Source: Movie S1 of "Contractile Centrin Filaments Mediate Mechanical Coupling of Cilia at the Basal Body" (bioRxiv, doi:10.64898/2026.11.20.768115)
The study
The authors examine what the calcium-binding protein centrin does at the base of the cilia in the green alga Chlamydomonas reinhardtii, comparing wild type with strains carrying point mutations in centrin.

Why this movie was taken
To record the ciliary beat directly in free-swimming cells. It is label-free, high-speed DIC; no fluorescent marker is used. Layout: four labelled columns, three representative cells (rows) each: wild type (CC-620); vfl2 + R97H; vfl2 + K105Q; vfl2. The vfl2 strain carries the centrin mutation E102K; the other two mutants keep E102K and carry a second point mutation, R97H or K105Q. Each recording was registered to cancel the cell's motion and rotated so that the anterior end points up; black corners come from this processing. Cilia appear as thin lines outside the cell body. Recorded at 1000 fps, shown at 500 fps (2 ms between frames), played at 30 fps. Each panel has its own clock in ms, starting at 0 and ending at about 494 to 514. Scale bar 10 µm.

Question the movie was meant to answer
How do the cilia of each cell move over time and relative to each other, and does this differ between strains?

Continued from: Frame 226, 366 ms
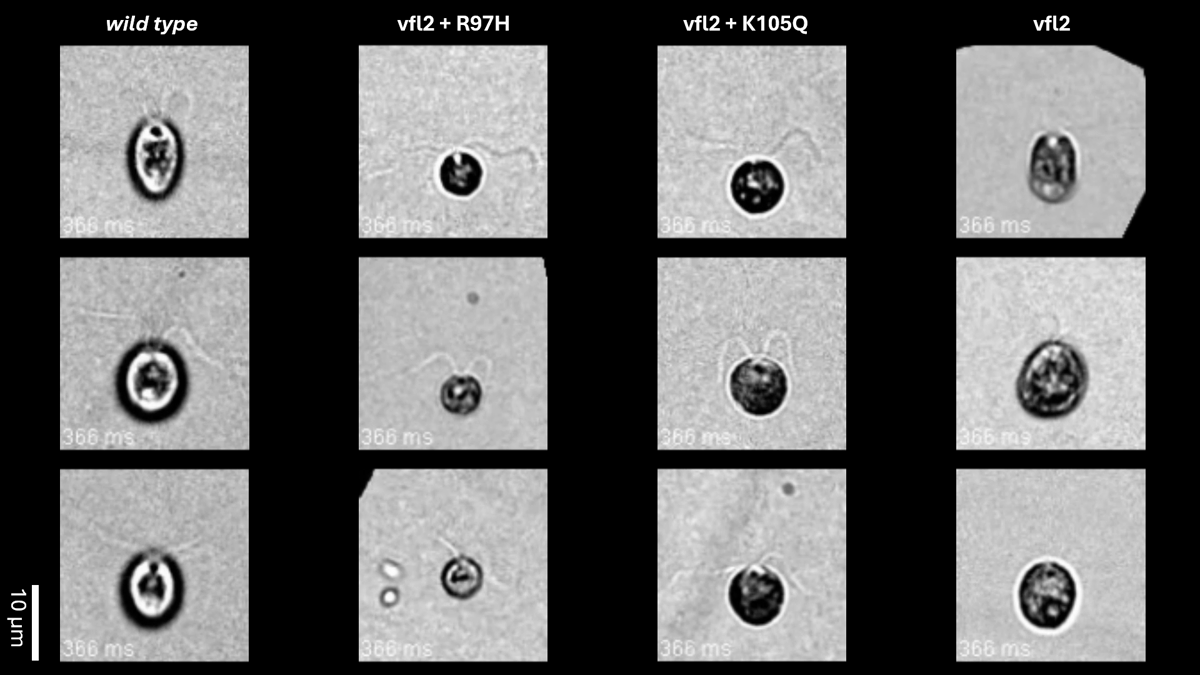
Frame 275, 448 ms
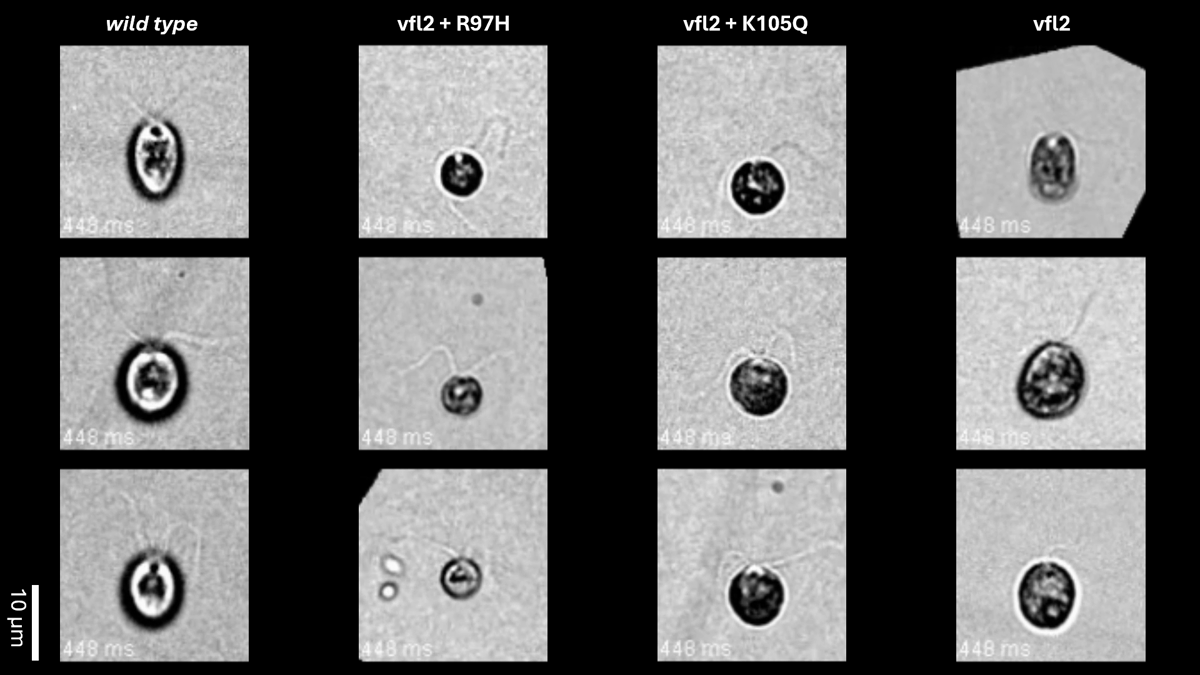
The middle R97H cell runs its cilia at different rates, so they drift in and out of step. Both lie outstretched near 410 ms; the faster one extends again near 428 and 448 ms, every 19-20 ms, while the slower is still an upright hook at 428 ms and outstretched only at 438-440 ms, after about 27 ms. The faster cilium matches wild type, so E102K plus R97H probably leaves coupling too weak to hold unequal axonemes together. The lowest R97H cell differs: both its cilia cycle in about 26 ms in a fixed order, one hooking at 428 ms and the other at 434 ms.

The middle wild-type cell raises both cilia together at 372 and 438 ms but is mismatched at 382-394, 426-432 and 448 ms, one cilium often taking about 30 ms against 21 ms in its partner. The lowest wild-type cell re-forms paired arches about every 22 ms.

The upper K105Q cell folds one cilium beside its body from about 430 ms and keeps it there while the other beats. The middle K105Q cell arches both sides with a lag of a few milliseconds, whereas the lowest extends one beside a looped partner. The middle vfl2 cell sweeps one cilium at 426 and 442 ms and the other at about 430 and 446-448 ms, so both keep the same rate with a lag of 4-6 ms.

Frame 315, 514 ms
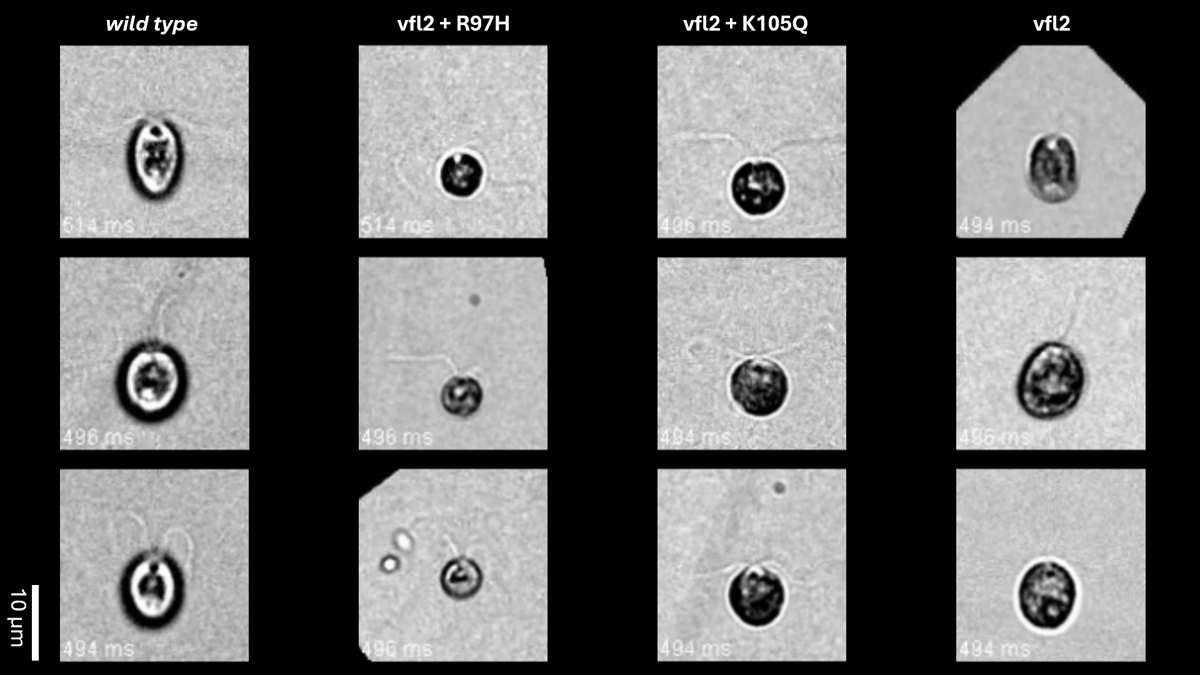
The upper and lowest wild-type cells keep their two axonemes coupled to the end. The upper cell arches both cilia near 500-504 ms, opens them together and sweeps them sideways by 514 ms; the lowest shows paired arches again at 494 ms, about two of its 22 ms cycles after 448 ms. Only the upper wild-type and R97H recordings run past 496 ms, so cilia held still elsewhere after that are not arrested.

The upper K105Q cell releases the cilium it had kept folded beside the body: it rises as an arch at 472-480 ms while its partner is also arched, and both then spread nearly symmetrically by 496 ms. A cilium can thus pause for some 40 ms, during two beats of its partner, and restart. The upper R97H cell re-bends one cilium near 504-508 ms and extends it by 514 ms, while its partner curves beside the body. The double mutants therefore pair intermittently, compatible with partly restored coupling.

The middle vfl2 cell repeats its 448 ms pose at 496 ms, as three 16 ms cycles would predict. Near 490 ms one cilium sweeps outward as the other rises, 4-6 ms behind, so the offset is now about a third of a cycle rather than strict alternation. E102K thus probably disturbs timing more than bending, although three cells per strain cannot rank the mutants.

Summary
*Chlamydomonas* swims with two anterior cilia. Dynein-driven doublet sliding bends each axoneme, and in other work centrin-containing distal fibers link the basal bodies that anchor the pair [PMC4888484]. The movie shows only the resulting beat.

In the upper and lowest wild-type cells, both cilia beat at one rate (about 50 and 45 Hz) and re-form paired arches every 20-22 ms throughout. The middle wild-type cell was in step from 38 to 122 ms but then slipped repeatedly (142, 204, 336, 366, 426-432 ms), one cilium beating more slowly.

The middle vfl2 cell bent two cilia fully. Their phase shifted during the first 100 ms; then both held about 59 Hz, with a lag falling from 8-10 to 4-6 ms. The lowest vfl2 cell had at least two cilia side by side, one cycling in about 17 ms and the other in about 30 ms. The upper cell's visible cilium beat at about 73 Hz.

Double mutants showed several behaviors. The middle K105Q cell paired for several beats, then slipped (near 95, 200 and 300 ms). The lowest K105Q (about 55 and 39 Hz) and middle R97H (about 40 and 50 Hz) cells ran unequal rates. The lowest R97H cell alternated at about 38 Hz from 146 ms. The upper cell of each held one cilium nearly still for long stretches while the other beat.

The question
The movie answers it well for these cells. Power and recovery strokes occur in all four strains, while relative timing differs. Two of three wild-type cells stay paired; none of the mutant cells with two clear cilia does so throughout. The middle vfl2 cell keeps an offset after 100 ms, and K105Q and R97H cells pair only at times (middle K105Q at 24-70 and 346-366 ms; middle R97H only until about 45 ms).

All six double-mutant cells carry two cilia on opposite sides, yet none holds a stable paired stroke. This is compatible with a second mutation restoring cilium placement better than coupling; other work reports vfl2 revertants with recovered ciliary number but distal-fiber defects in some [PMC13628304]. Three cells per strain, the faint upper vfl2 cell and the uneven wild-type cell prevent ranking the mutants.

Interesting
1. Losing the paired stroke need not mean free running. The middle vfl2 cell keeps a lag of about a third to a half of a cycle for more than 20 beats, and the lowest R97H cell alternates similarly after an early slip. Residual coupling favoring an offset would explain this; nearly equal intrinsic rates could mimic it. Confidence is moderate for the pattern, low for the cause. Long phase traces in many cells, with fluid viscosity varied, would test it.

2. Where pairing fails, the two cilia of one cell often differ in rate by about 20-40% (middle and lowest K105Q, middle R97H, at times the middle wild type), and more in the lowest vfl2 cell. In other work the isolated trans cilium beats faster than the cis [PMC3973360], so weaker coupling may expose intrinsic differences; centrin could also affect the axoneme directly. Confidence is moderate for the rates, low for the cause. Identifying cis and trans by the eyespot would test it.

3. Uneven beating probably rocks the body. In the lowest K105Q cell, a background speck sways around the registered cell at about 38.5 and 54.7 Hz, the rates of its two cilia, and the middle R97H cell shows a similar sway. Registration errors caused by the cilia themselves could mimic it, and the upper vfl2 cell shows no such peak at its 73 Hz beat. Confidence is low to moderate. Body-angle tracking in unregistered recordings would test it.

